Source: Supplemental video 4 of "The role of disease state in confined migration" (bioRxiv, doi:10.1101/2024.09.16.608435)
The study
The author seeds healthy and cancerous human cells into collagen I-coated PDMS chips with narrow microchannels, and compares the cells and their nuclei before, during and after passage through channels 3 or 10 µm wide. No external pressure is applied.

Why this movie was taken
It belongs to the part on cell cycle state and confinement. It shows live MDA-MB-231 cells, a highly metastatic human breast cancer line, carrying the FUCCI cell cycle reporter, with 10 µm channels; a companion movie uses 3 µm channels. According to the paper, red marks G1, yellow early S, green late S/G2/M, and cells are colourless between M and G1. In this file the red signal seems to be displayed as orange, so orange and yellow may be hard to separate. Single panel, widefield microscope; the channels run horizontally between open areas at left and right. Cells were imaged over 2-3 days; the frame interval is not given and no clock is printed. Scale bar 10 µm.

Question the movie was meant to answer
Which cell cycle phases are cells in when they enter and move through channels of this width, and does their colour change there?

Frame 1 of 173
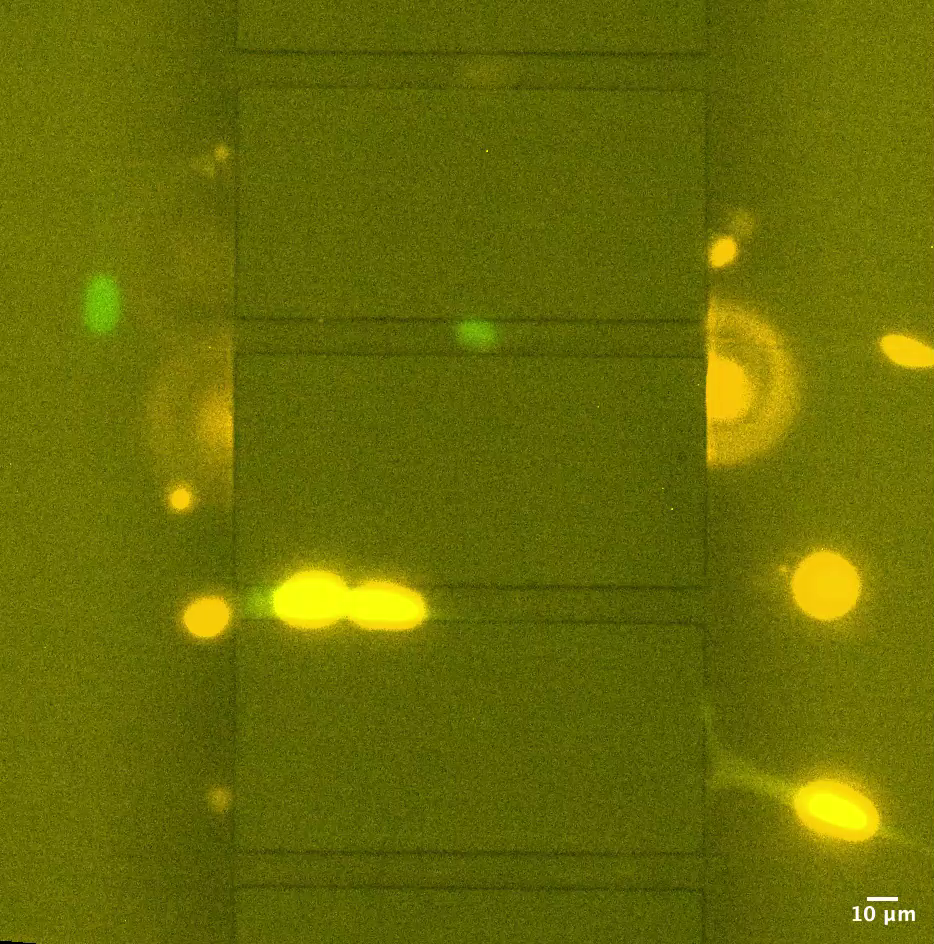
MDA-MB-231 cells crawl without applied pressure through collagen-coated channels about as wide as their nuclei, pulling themselves along by adhesion and actomyosin contractility. Their FUCCI reporter reads cell cycle through protein destruction: in the usual design, a Cdt1 fragment builds up in G1 and is degraded in S phase, while a Geminin fragment accumulates from S phase and is removed by APC/C from late mitosis. Both together mark the G1/S transition or early S. The experiment asks which phases allow entry, and whether the cycle advances in a 10 µm channel, where squeezing should be mild.

At the start, cells in different phases already occupy channels. One nucleus midway along a channel carries only the S/G2/M reporter, as does another in the open area. In the channel below, two nuclei sit in tandem with both reporters strong, suggesting early S; overexposure hides their ratio and true width. They could be sisters or simply neighbours. Most open-area cells show mainly the G1 reporter, though the compact, round ones may be poorly attached or dying. One double-positive cell outside extends a thin process to the channel block, probably exploring its wall. A single frame cannot reveal direction of travel, and newly divided, reporter-negative cells would be invisible.

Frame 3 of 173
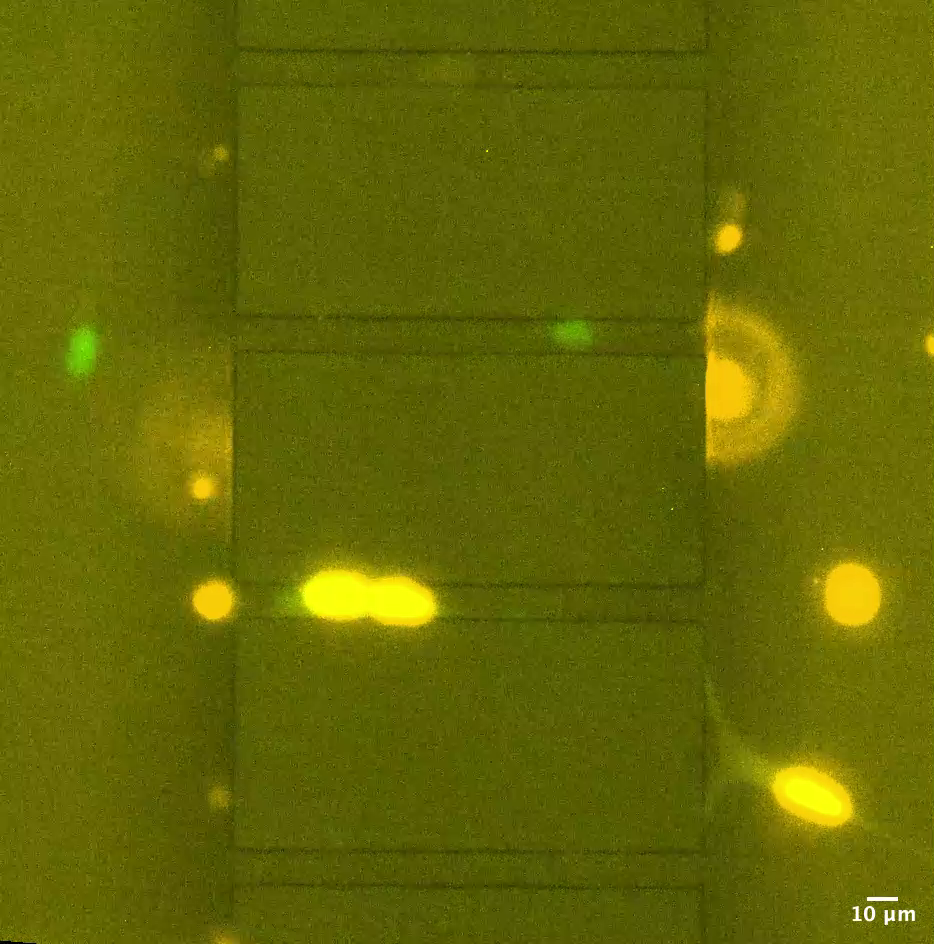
Migration inside the channels is active and does not depend on one cycle phase: cells carrying different reporter states all advance, with no clear switch in colour. The S/G2/M cell covers about 30 µm along its channel, its nucleus keeping a similar compact shape, so 10 µm of width seems to hinder it little. The double-positive pair moves the same way but only 5-9 µm, the rear nucleus gaining on the front one. Faint signal further ahead may be the leader's protrusion. A dim nucleus in another channel moves the opposite way, which argues against bulk flow along all channels; it may be in early G1 or simply express little reporter.

Outside, the double-positive cell's nucleus comes about 10 µm closer to the channel block while its front fans out along the wall, probably adhering to collagen and pulling the body forward by actomyosin contraction. The round G1-reporter cells also shift, but could be drifting passively.

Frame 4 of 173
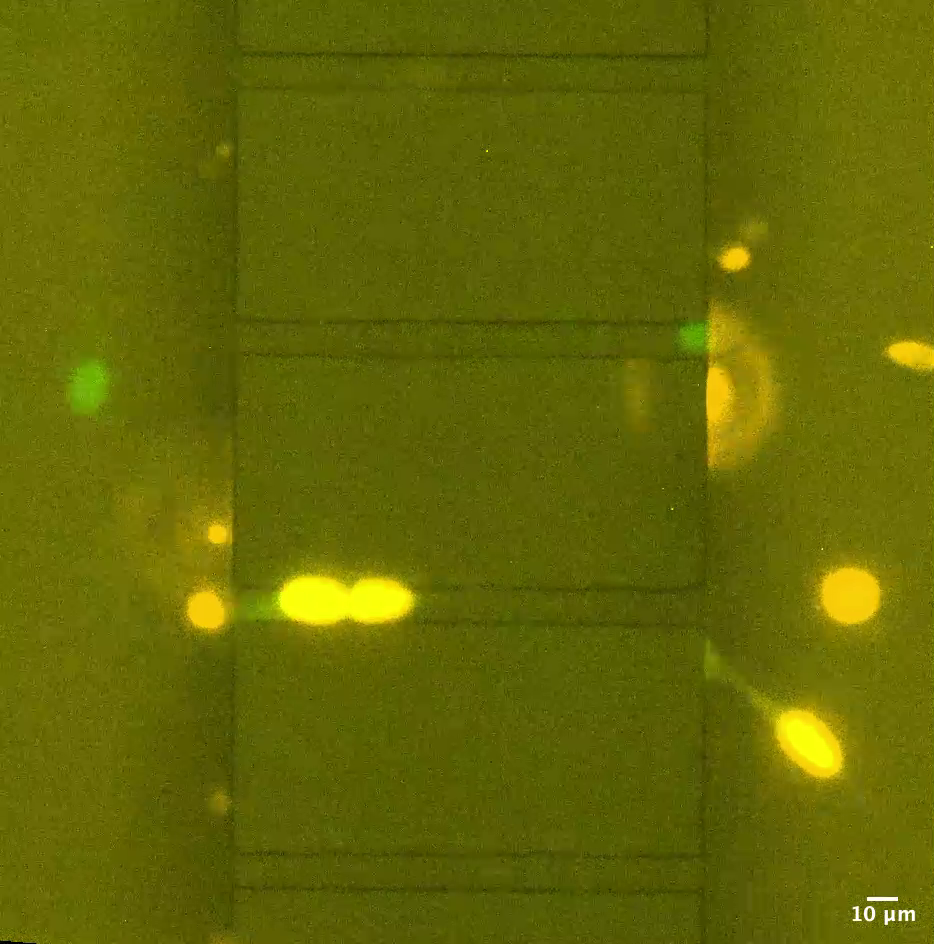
The channel cells are steering independently. The S/G2/M cell advances nearly 40 µm and brings its nucleus to the channel exit, still reading S/G2/M, so traversing a 10 µm channel has not visibly altered its cycle state. The channel edge cuts off its signal, so whether part of the nucleus is already outside is unclear.

The double-positive pair instead backs up about 8 µm, the two nuclei moving together. A faint reporter-bearing extension now reaches almost to the opposite mouth, making this side the likelier leading edge; the faint signal I suggested earlier as a leader's protrusion looks doubtful. Such reversals suggest the cell's front-rear polarity has flipped, probably through a shift in where actin protrusion and myosin contraction dominate.

Outside, the double-positive cell gathers its broad fan into one narrow foot just beside the channel entrance. Its nucleus moves about 17 µm and realigns with this process, as if pulled along its axis. It has not entered.

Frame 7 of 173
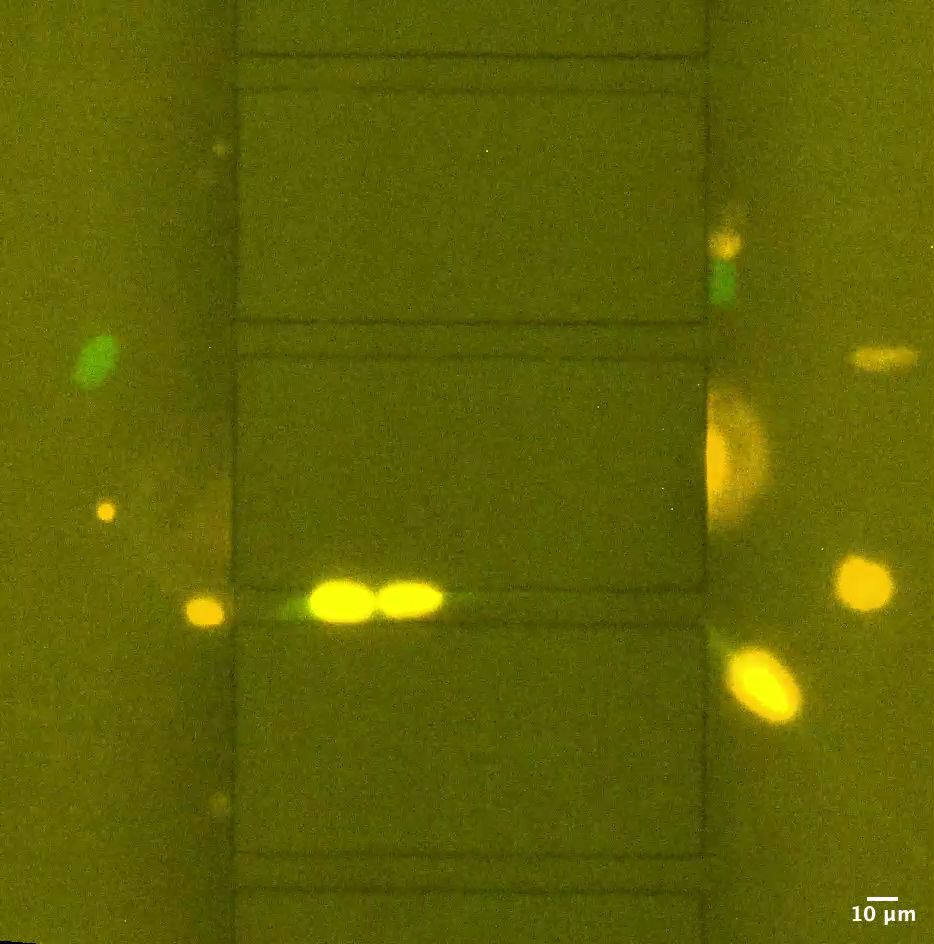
The S/G2/M cell has now left its 10 µm channel with the same reporter state, completing an exit without a visible cycle switch. Rather than heading into open space, it turns and follows the outer wall for nearly 20 µm, its narrow nucleus hugging the block. Collagen along the wall may offer a continuous adhesive track.

The double-positive pair reverses again, advancing about 10 µm deeper while both reporters remain strong. The extension I took for a leading edge shortens behind them and faint signal reaches ahead, so it now acts as a tail. Repeated reversals suggest competing protrusions rather than a blocked nucleus.

The outside double-positive cell holds its foot on the wall, then its nucleus lurches roughly 20 µm toward the channel mouth as the process shortens, consistent with actomyosin contraction against an anchored front. The foot reaches the entrance corner, but the nucleus remains outside. One tiny G1-reporter body jumps over 35 µm without a protrusion, probably loose dead material.

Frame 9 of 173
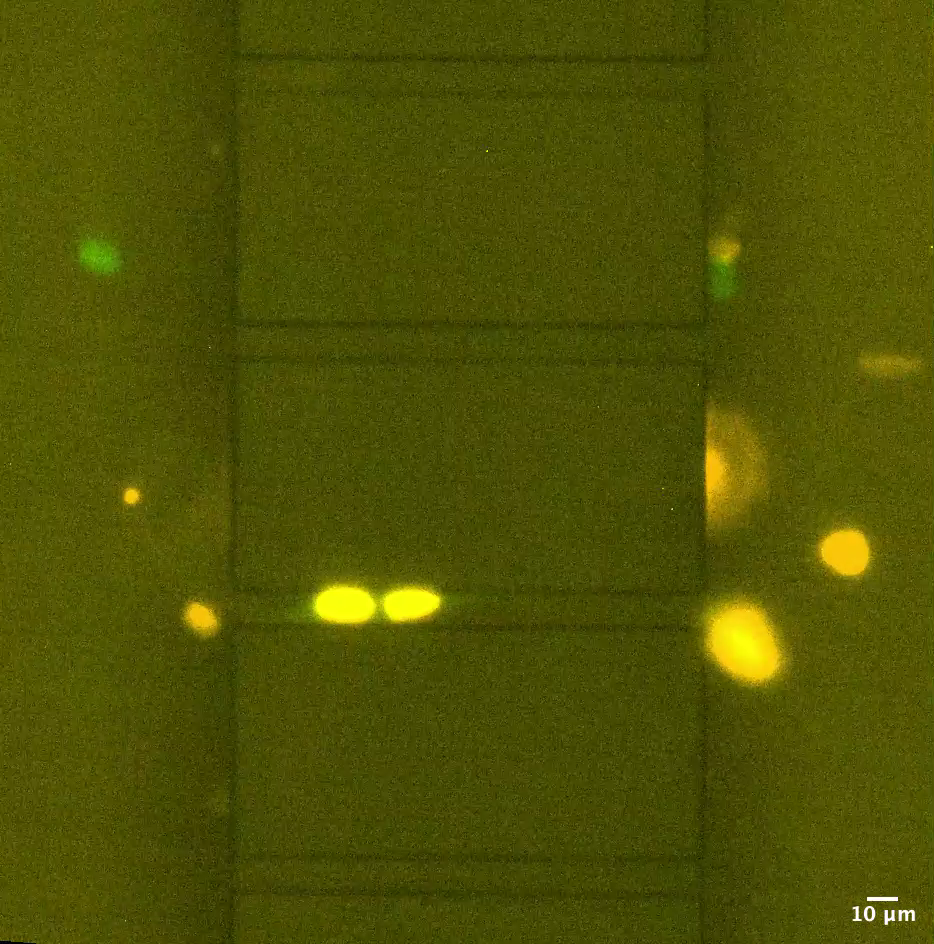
The double-positive cell outside is reeling itself in to the channel entrance: its nucleus moves about 15 µm, the leading process disappears into the body, and the nuclear front now sits against the corner of the mouth. This fits continued actomyosin contraction toward an anchored front. The nucleus also looks broader and blurrier, perhaps because the cell rounds up or lifts as it meets the wall. It appears wider than the 10 µm channel, although glare exaggerates this, so entry would probably require it to turn and narrow.

The double-positive pair has almost stopped, neither advancing nor reversing, while a gap of roughly 2 µm opens between the nuclei. The exited S/G2/M cell also stalls, its nucleus against a compact G1-reporter body that may block its path along the wall. By contrast, the S/G2/M cell on the opposite open side travels over 30 µm parallel to the block and its nucleus reorients, so this phase does not itself limit movement.

No cell clearly changes reporter state; the field-wide dimming is not evidence of reporter degradation.

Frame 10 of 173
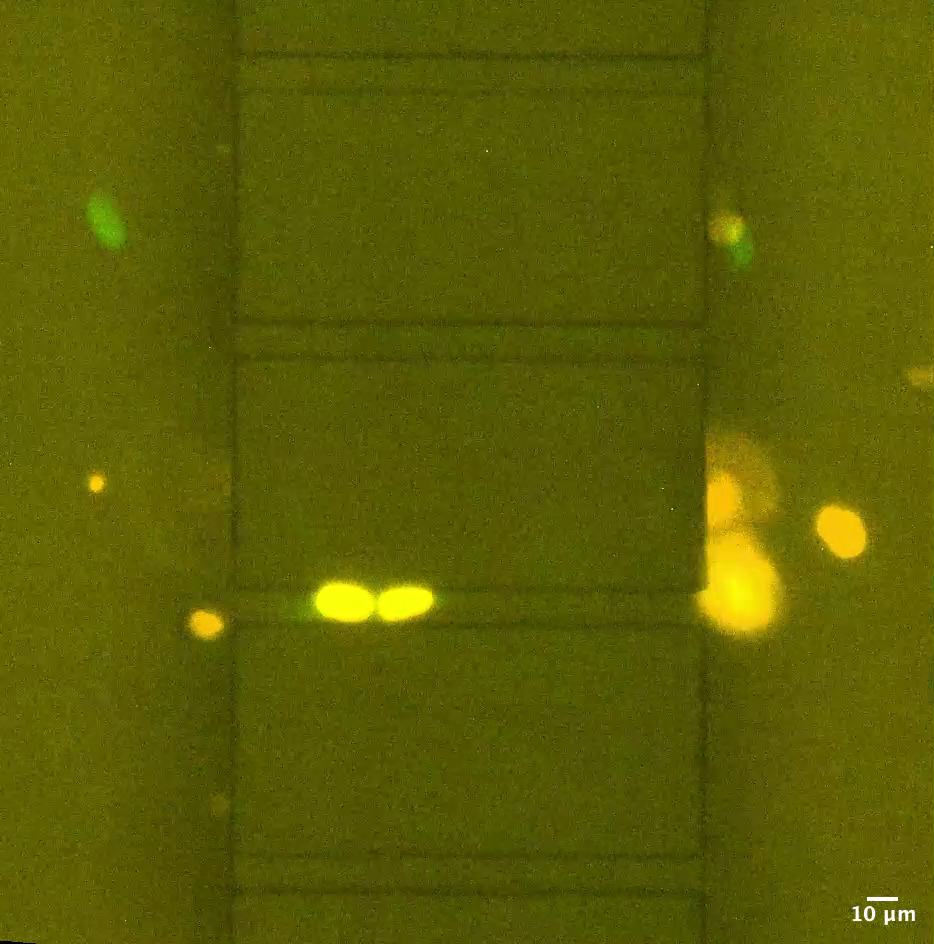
The double-positive cell is now probing the channel it had been approaching. Its signal centre moves nearly 20 µm along the wall to face the mouth, and a blunt lobe pokes 2-3 µm inside. The bulk stays outside, much wider than the opening, with a broad shoulder extending past the mouth along the wall to a G1-reporter body. The cell is therefore probably pushing on two fronts, and has not committed to entry. The lobe could be cytoplasm or nucleus, since glare hides the boundary. Both reporters remain visible, consistent with early S at the entrance.

Inside the channel, the double-positive pair remains nearly stationary and its gap nearly closes, so the earlier separation was not the start of lasting divergence.

The exited S/G2/M cell advances about 12 µm and slips around the G1-reporter body, which also shifts; this weakens my suggestion that it was blocked. The S/G2/M cell on the opposite side moves a similar distance and elongates. No cell clearly changes reporter state.

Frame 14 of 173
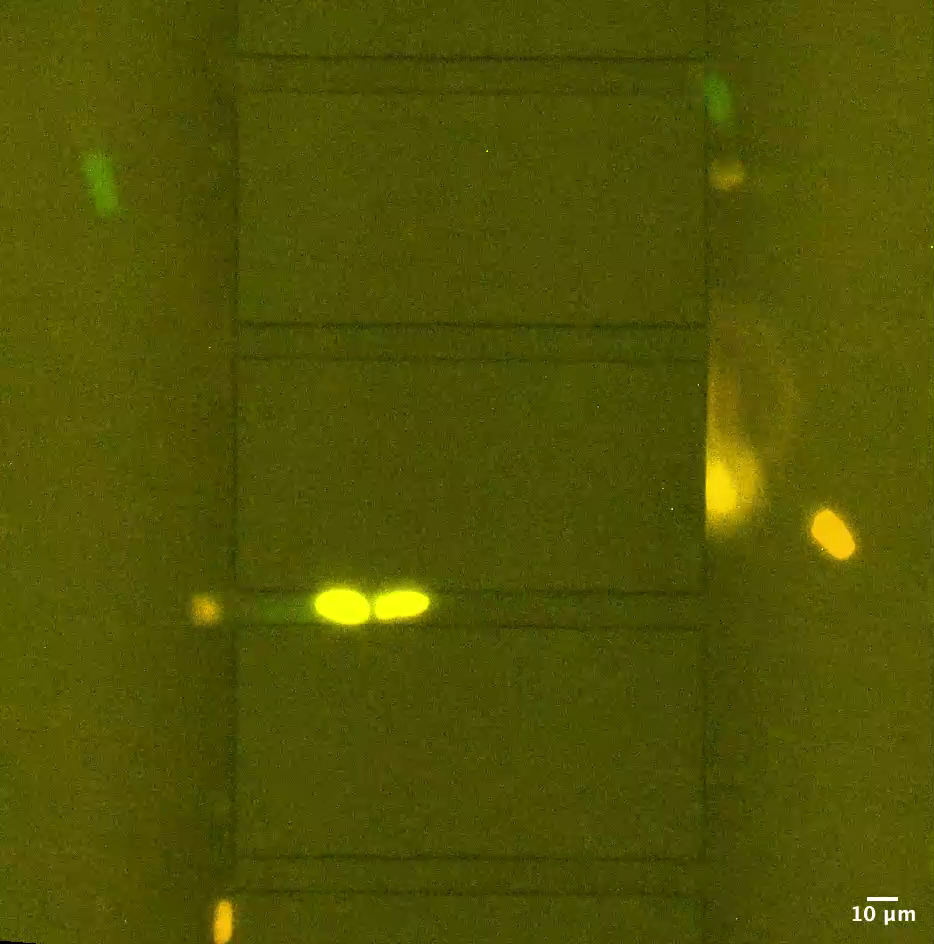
The double-positive cell abandons the entrance: its lobe withdraws from the mouth, then its bulk moves about 30 µm back along the wall. Both reporters persist, so this failed entry has no visible cycle switch. Faint signal trailing along the wall ahead of it suggests that a competing protrusion won and the cell repolarised, though its blurred outline leaves the nucleus undefined. The neighbouring G1-reporter body fades into a defocused ring, so the "broad shoulder" I described was probably partly its out-of-focus light.

The exited S/G2/M cell continues nearly 50 µm along the wall, reaching the next channel's mouth with its nucleus still outside. Across the block, an elongated G1-reporter nucleus comes into view hugging the wall just short of another mouth. Wall-following thus occurs in different phases, probably through contact guidance, and brings cells to entrances.

The confined pair stays put with both reporters strong, while its faint rear extension lengthens again toward the nearer mouth, so protrusion continues without net movement.

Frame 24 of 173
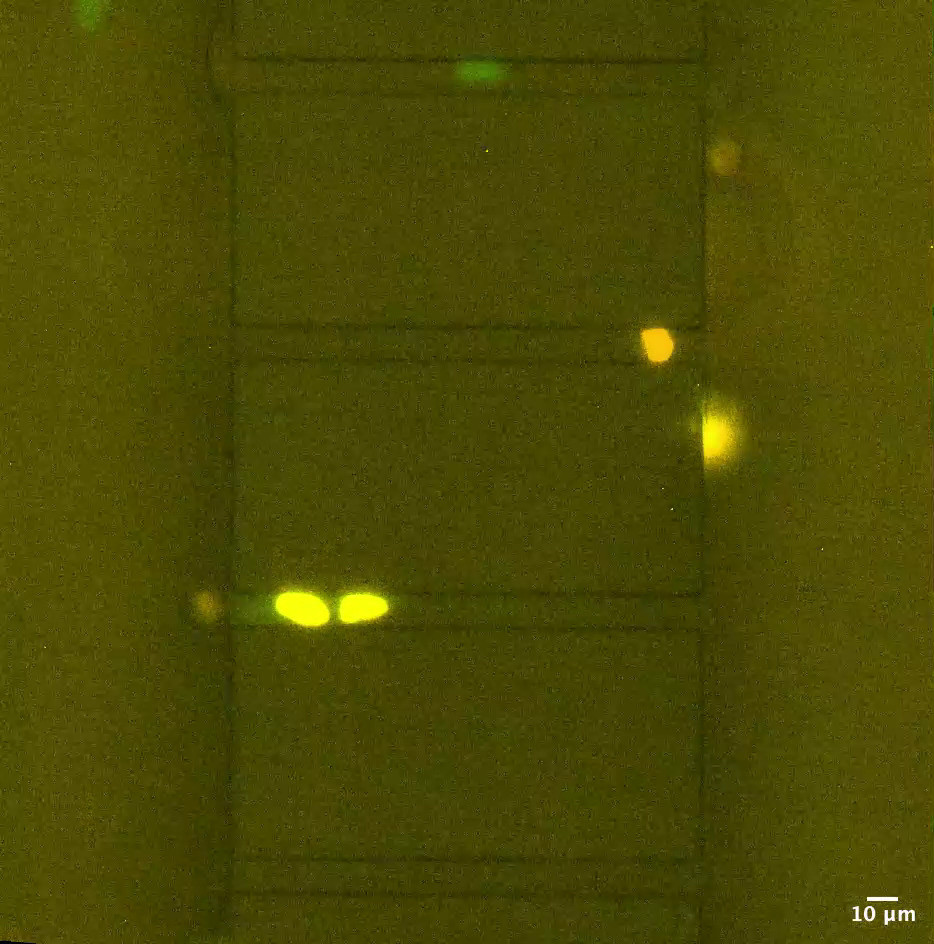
Cells now enter channels in two different cycle states, without a visible reporter switch. The S/G2/M cell, which had already crossed one channel, turns its nucleus from the wall to the axis of the next channel and goes in. It creeps just inside, then runs about 55 µm to midway, its slender nucleus apparently clear of the sidewalls. Entry and repolarisation thus seem slower than transit.

A G1 cell that was round at the start has spread and elongated. It crosses open ground, slides along the wall past the rounded double-positive cell and enters the middle channel, one channel beyond the pair's channel that the double-positive cell had probed. It was therefore alive and migratory. Its nucleus becomes blocky as it enters, spanning nearly the full 10 µm, though overexposure exaggerates this.

The double-positive cell stays on the wall between these two mouths, blurred, probably lifted from the floor. The confined pair reverses by about 12 µm behind its faint extension. Since the start, the unsaturated rims of its nuclei have shifted from Cdt1-dominated toward Geminin, while G1 cells kept their ratio. The pair thus probably advances through G1/S inside the channel. At the opposite wall, the G1 cell leaves the field without entering.

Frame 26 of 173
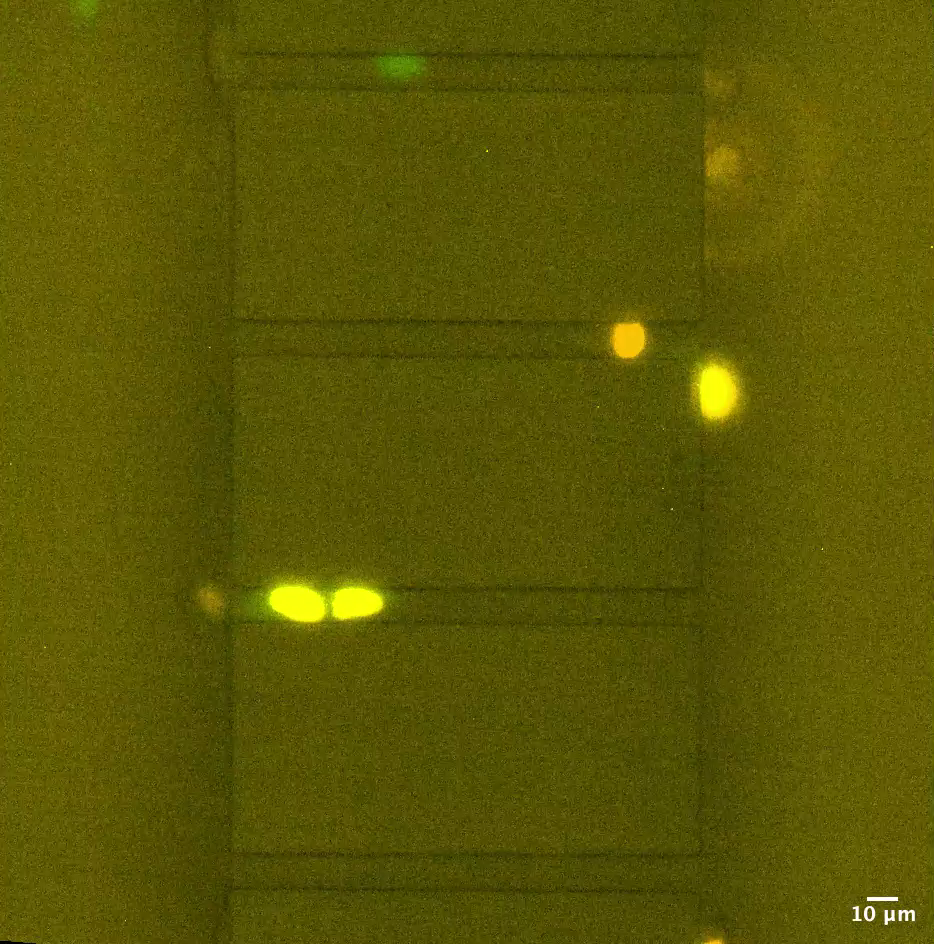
The S/G2/M cell keeps its polarity on its second channel, moving another 25 µm or so toward the far mouth with an unchanged slender nucleus and reporter state. The G1 cell also commits, moving about 9 µm deeper, but its nucleus is broader across the channel than along it and appears to touch both sidewalls. Wall contact may add drag, but so might its recent entry, so the speed difference cannot be assigned to cycle phase. All this movement falls in the last frame step; the one before looks like a repeated image, not a pause.

Outside, the double-positive cell moves about 13 µm farther along the wall, away from the pair's channel that it had abandoned and toward the middle channel, which it has not yet tried. Its nucleus sharpens into an oval parallel to the wall, consistent with resettling and spreading after being lifted. Wall-following is thus carrying it from one entrance to the next, as it did the S/G2/M cell. It retains both reporters, but its unsaturated rim, almost G1-like at the start, now carries clearly more Geminin. It is therefore probably moving from the G1/S boundary into S phase before it enters any channel.

The confined pair barely moves, and no cell visibly changes phase outright.

